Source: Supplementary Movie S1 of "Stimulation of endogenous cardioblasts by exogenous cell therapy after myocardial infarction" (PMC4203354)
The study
The authors use Myh6-MerCreMer/ZEG mice, in which 4OH-tamoxifen permanently switches cells with active alpha-myosin heavy chain promoter from lacZ to GFP. They give the drug daily after a sham operation or a heart attack (coronary artery ligation), digest the heart, filter out the adult heart muscle cells, and study the small GFP+ cells that remain.

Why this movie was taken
It is part of the basic description of these GFP+ cells. The filtered heart cells, not sorted for GFP, were plated on fibronectin-coated glass-bottom dishes in DMEM/F12 with 20% serum and bFGF, without cardiac differentiation medium. The movie shows a living GFP+ cell after 1 day in culture. It is a single grey transmitted-light (bright field) panel with no fluorescence; GFP is shown only in the matching still images. No label marks which object is the GFP+ cell. Whether the heart was infarcted is not stated for this movie. No clock, frame interval or scale bar is visible.

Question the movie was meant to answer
Does a small GFP+ cell show any contractile activity of its own in early culture, or does it stay still?

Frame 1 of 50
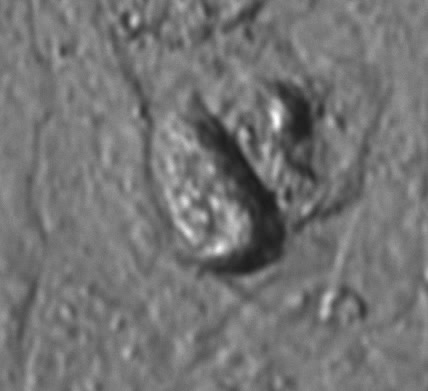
The most likely candidate for the GFP+ cell is the thick, elongated cell with rounded ends at the centre, although GFP is not visible here and nothing marks it. Its steep relief shading suggests that it stands well above the dish, so after a day on fibronectin it has probably attached but spread little. Its interior is coarsely granular, perhaps with mitochondria and vesicles, and I can make out no sarcomere striations. A smaller raised cell or cell fragment lies beside it, and faint thin edges around both suggest flat, well-spread neighbours, probably fibroblasts or other stromal cells that passed the filter.

The GFP tag records that the alpha-myosin heavy chain promoter was active when tamoxifen was given; it does not prove that the cell now has working myofibrils. In heart muscle cells generally, depolarisation lets calcium in through L-type channels, ryanodine receptors release more from the sarcoplasmic reticulum, and calcium on troponin lets myosin pull on actin until the calcium is pumped away. A cell with that machinery should shorten and relax repeatedly, whereas crawling or ruffling would be slower and irregular.

The movie tests whether this small cell can do so without differentiation medium. A single frame cannot tell rest from contraction, so this outline serves as the reference.

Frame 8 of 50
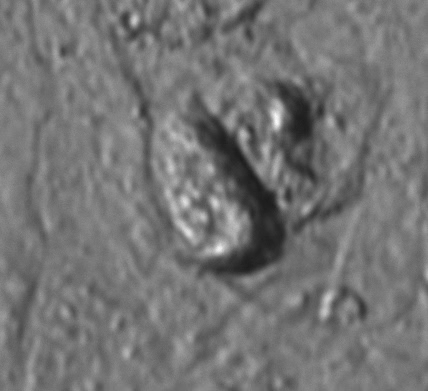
The candidate cell stays at rest through this interval: its rounded ends, long edges and internal granules keep the same positions, and neither the smaller raised neighbour nor the thin surrounding edges are tugged. A twitch large enough to see should shorten the cell or drag its granules inward, and neither happens.

This does not yet show that the cell cannot contract. A beating heart cell also lies still between beats, while calcium pumps keep cytosolic calcium low and troponin-tropomyosin blocks myosin from actin, and the frame interval is unknown, so this could be one short pause. Immature or sparse myofibrils, or a lack of spontaneous depolarisation, would look the same.

The cell also shows no ruffling or crawling. Granules in living cytoplasm usually shift over minutes, so their fixed pattern probably means that little real time has passed.

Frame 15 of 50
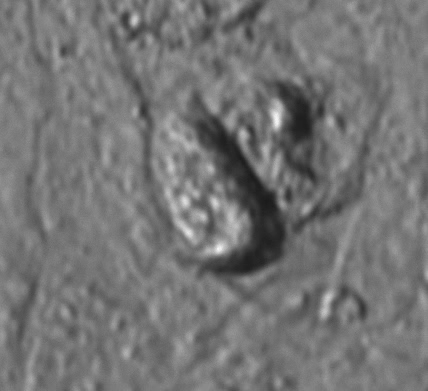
The candidate cell remains at rest, with no visible shortening or recoil. Its rounded ends, long edges and granules hold their places, and the smaller raised neighbour and thin surrounding edges are not pulled either. No part of the cell shows even a local twitch, such as a few immature myofibrils might produce by dragging nearby granules.

This extends the quiet period without settling its cause. The cell may lack organised sarcomeres, may have them but not depolarise on its own, or may be between widely spaced beats. Adult mouse ventricular cells generally stay quiet unless stimulated, so stillness alone would not rule out a heart muscle identity. A fully isometric contraction, held by firm adhesion to fibronectin, is also possible, but it would probably still shift some granules in a cell this thick and little spread. Calcium or voltage imaging would be needed to separate these.

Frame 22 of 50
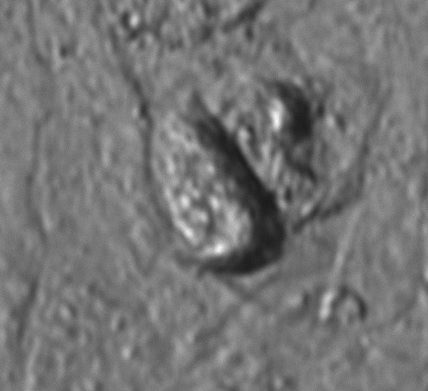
The candidate cell is still at rest: its length, rounded ends and granule pattern are unchanged, and neither the raised neighbour nor the thin edges around it are pulled. Nothing visible in this stretch suggests a cycle of shortening and relaxation, so a beat frequent enough to recur within these few frames becomes less likely, although a brief twitch between frames, or a longer pause, remains possible.

The cell also shows no sign of acute deterioration. Heart muscle cells overloaded with calcium after isolation typically go into contracture and bleb, and this cell does neither during the interval. That fits a stable, quiescent cell but does not prove it is healthy, because a cell that died earlier could also lie still. The absence of motion therefore still cannot separate missing sarcomeres from intact ones that are simply not being activated.

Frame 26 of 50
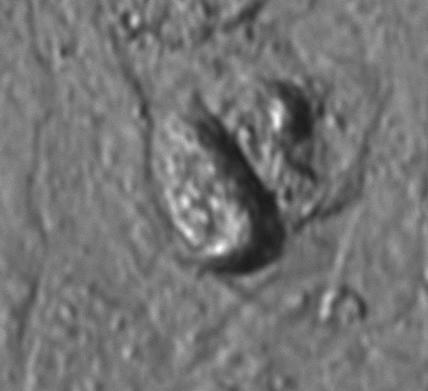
The candidate cell contracts once at the end of this interval. It lies at rest through frame 25, then at frame 26 its body draws inward: the broad end and the steep flank move toward the interior, the narrower end moves toward the broad end, and the granules between converge with them. The stroke is tiny, about half a per cent of the cell's length and width, which is why the granule pattern looks almost unchanged. One side of the broad end bulges slightly outward, as expected if nearly incompressible cytoplasm is squeezed.

Surroundings farther off and the smaller raised body stay still within the measurement limit, so neither drift of the dish nor image noise explains the movement. Only the thin surface just beyond the narrower end is drawn toward the cell, so the pull probably reaches a thin extension of this cell or an attached neighbour.

The coordinated inward movement of both flanks and both ends, reached within one recorded image, fits a twitch by myosin pulling on actin and is hard to explain by crawling or drifting granules. The trigger is not visible: a spontaneous depolarisation or a calcium release starting inside the cell would look alike here.

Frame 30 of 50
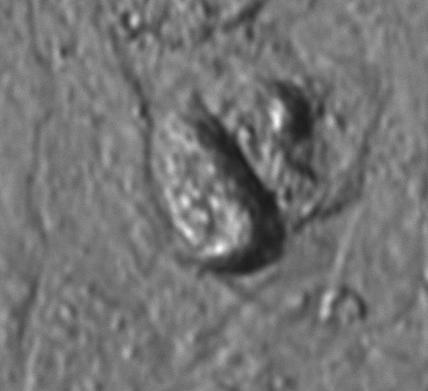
The candidate cell relaxes in this interval. The contracted shape seen at frame 26 lasts through frame 29, and at frame 30 the broad end, narrower end and flanks are back at their resting positions, with the granules returned to their earlier spacing. The file shows one recorded image several times across frames 26 to 29, so this is not a measured hold: the whole twitch fits between the resting images before and after it.

Shortening followed by prompt recovery of the same parts is what distinguishes a twitch from contracture, in which the cell would stay shortened, or from crawling, in which it would settle in a new place. In heart muscle cells generally, relaxation follows when calcium is pumped back into the sarcoplasmic reticulum and extruded, so that troponin-tropomyosin again blocks myosin. This cell probably relaxes that way, but nothing in the movie reports calcium or voltage. The recovery suggests elastic structures and attachments that restore its shape, and the thin surface beyond the narrower end springs back with it.

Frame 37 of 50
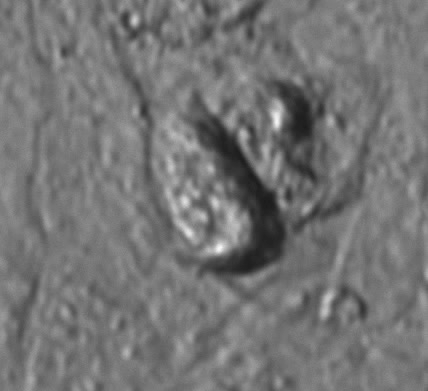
The candidate cell is at rest again after its twitch and does not contract a second time through frame 37. Its ends, flanks and granules stay within the small variation seen before the twitch, and the raised neighbour and thin surrounding edges are not pulled.

The pause says something about rhythm: the cell is not beating in quick succession, because the resting images on both sides of the twitch outnumber the single contracted one. It could be beating slowly, firing irregularly, or have twitched once in isolation, and one event gives no rate. Widely spaced recorded images could also miss a brief beat between them. If the twitch came from a spontaneous depolarisation, the membrane would have to drift back to threshold before the next one; if it came from calcium released inside the cell, the sarcoplasmic reticulum would have to refill and its release channels recover. The quiet period fits either. Calcium and voltage imaging together would separate them.

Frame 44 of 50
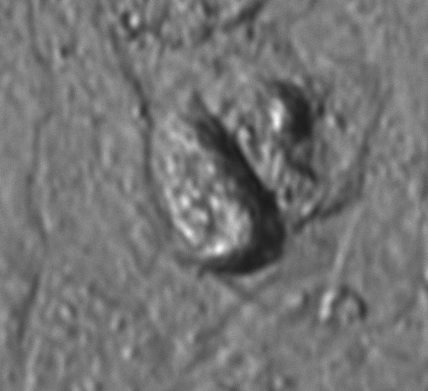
The candidate cell remains relaxed through this interval: its length, width and granule positions match the resting state before the twitch at frame 26, and no second contraction appears. The raised neighbour and thin surrounding edges are not pulled.

The cell therefore returned to its earlier length after contracting and did not slide into contracture or bleb, which argues against the twitch having been a terminal calcium overload. It does not rule out a stressed cell, because calcium-loaded heart muscle cells can also twitch singly. With one contraction so far, a regular pacemaker rhythm remains unproven.

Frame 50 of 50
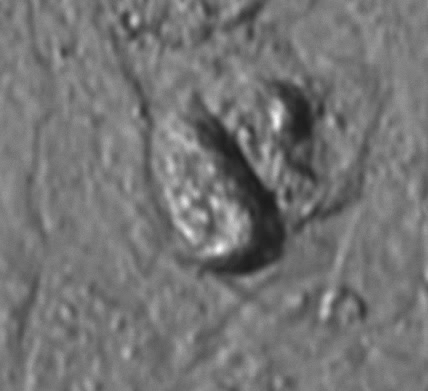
The candidate cell ends the movie at rest, with its ends, flanks and granules in the same arrangement as before its twitch. No second contraction appears in the last frames, and the raised neighbour stays still.

For the question asked, this cell did contract: at frames 26 to 29 its flanks and ends drew inward together by about half a per cent, and by frame 30 they had recovered. No stimulus is described and no other part of the field moved first, so the twitch was probably spontaneous. One event in a recording of unknown duration does not show a rhythm.

If this is the GFP+ cell, past alpha-myosin heavy chain promoter activity goes with a working, though weak, contractile apparatus after a day in culture without differentiation medium. The small stroke could mean sparse or misaligned sarcomeres, a small calcium release, or a full set held back by firm adhesion. Alpha-actinin staining with calcium imaging would help distinguish these.

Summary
The Myh6-MerCreMer/ZEG tag records that a cell's alpha-myosin heavy chain promoter was active when tamoxifen was given. It does not report whether working sarcomeres are present now. In heart muscle cells generally, depolarisation raises calcium, calcium lets myosin pull on actin, and pumping the calcium away lets the cell relax.

The likely GFP+ cell, thick, elongated and little spread, lies beside a smaller raised cell or fragment among probable flat stromal cells. It rests through frame 25. At frames 26 to 29 it twitches once: the broad end and both flanks draw inward and the narrower end moves toward the broad one, by about half a per cent of the cell's length and width. By frame 30 it has relaxed, and it stays at rest to frame 50. The thin surface just beyond the narrower end is pulled with it, while the raised neighbour and the farther field stay still. The cell shows no crawling, blebbing or lasting contracture. Real times are unknown. The file repeats about 15 distinct images, and the twitch occupies one of them.

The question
Yes: the candidate cell shows contractile activity, as one small twitch with recovery. The movement converges on the cell, is several times larger than the variation in the other images, appears in both released copies of the movie, and has no counterpart in the cell-free field, so compression, focus change or stage drift does not explain it. A single event does not establish regular beating or a rate, and brief beats between recorded images could be missed. In the paper's second movie, another such cell shifts in several separate images, so repeated activity is more evident there. No stimulus is described, so the twitch was probably spontaneous, but its trigger is not shown. GFP is not visible, so the cell's identity is inferred; that this cell contracts makes it a better candidate.

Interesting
First, the stroke is very small and uneven: the broad end and its flank move most, and one margin bulges outward. Sparse or misaligned myofibrils could do this, as could a local calcium release or firm adhesion. The movement is clear, its cause is not. Alpha-actinin staining, calcium imaging and a myosin inhibitor such as blebbistatin would test these.

Second, the twitch comes after only a day in culture. Atypically shaped cardiomyocytes, from a similar myocyte-removed fraction of mouse ventricle, develop into beating cells within 3 to 5 days (PMC5264617). This cell may therefore have left the heart with its contractile machinery already built, and could even be a small muscle cell that passed the filter. That is a guess. Fixing sorted GFP+ cells within hours of isolation and staining sarcomeres would test it.

Third, the smaller raised body does not move measurably during the twitch although it lies close by. It is therefore probably not contracting in step with the candidate, though it could be electrically coupled but unable to contract, or a fragment left by digestion. GFP and nuclear imaging, connexin 43 staining and dye transfer would identify the relationship.

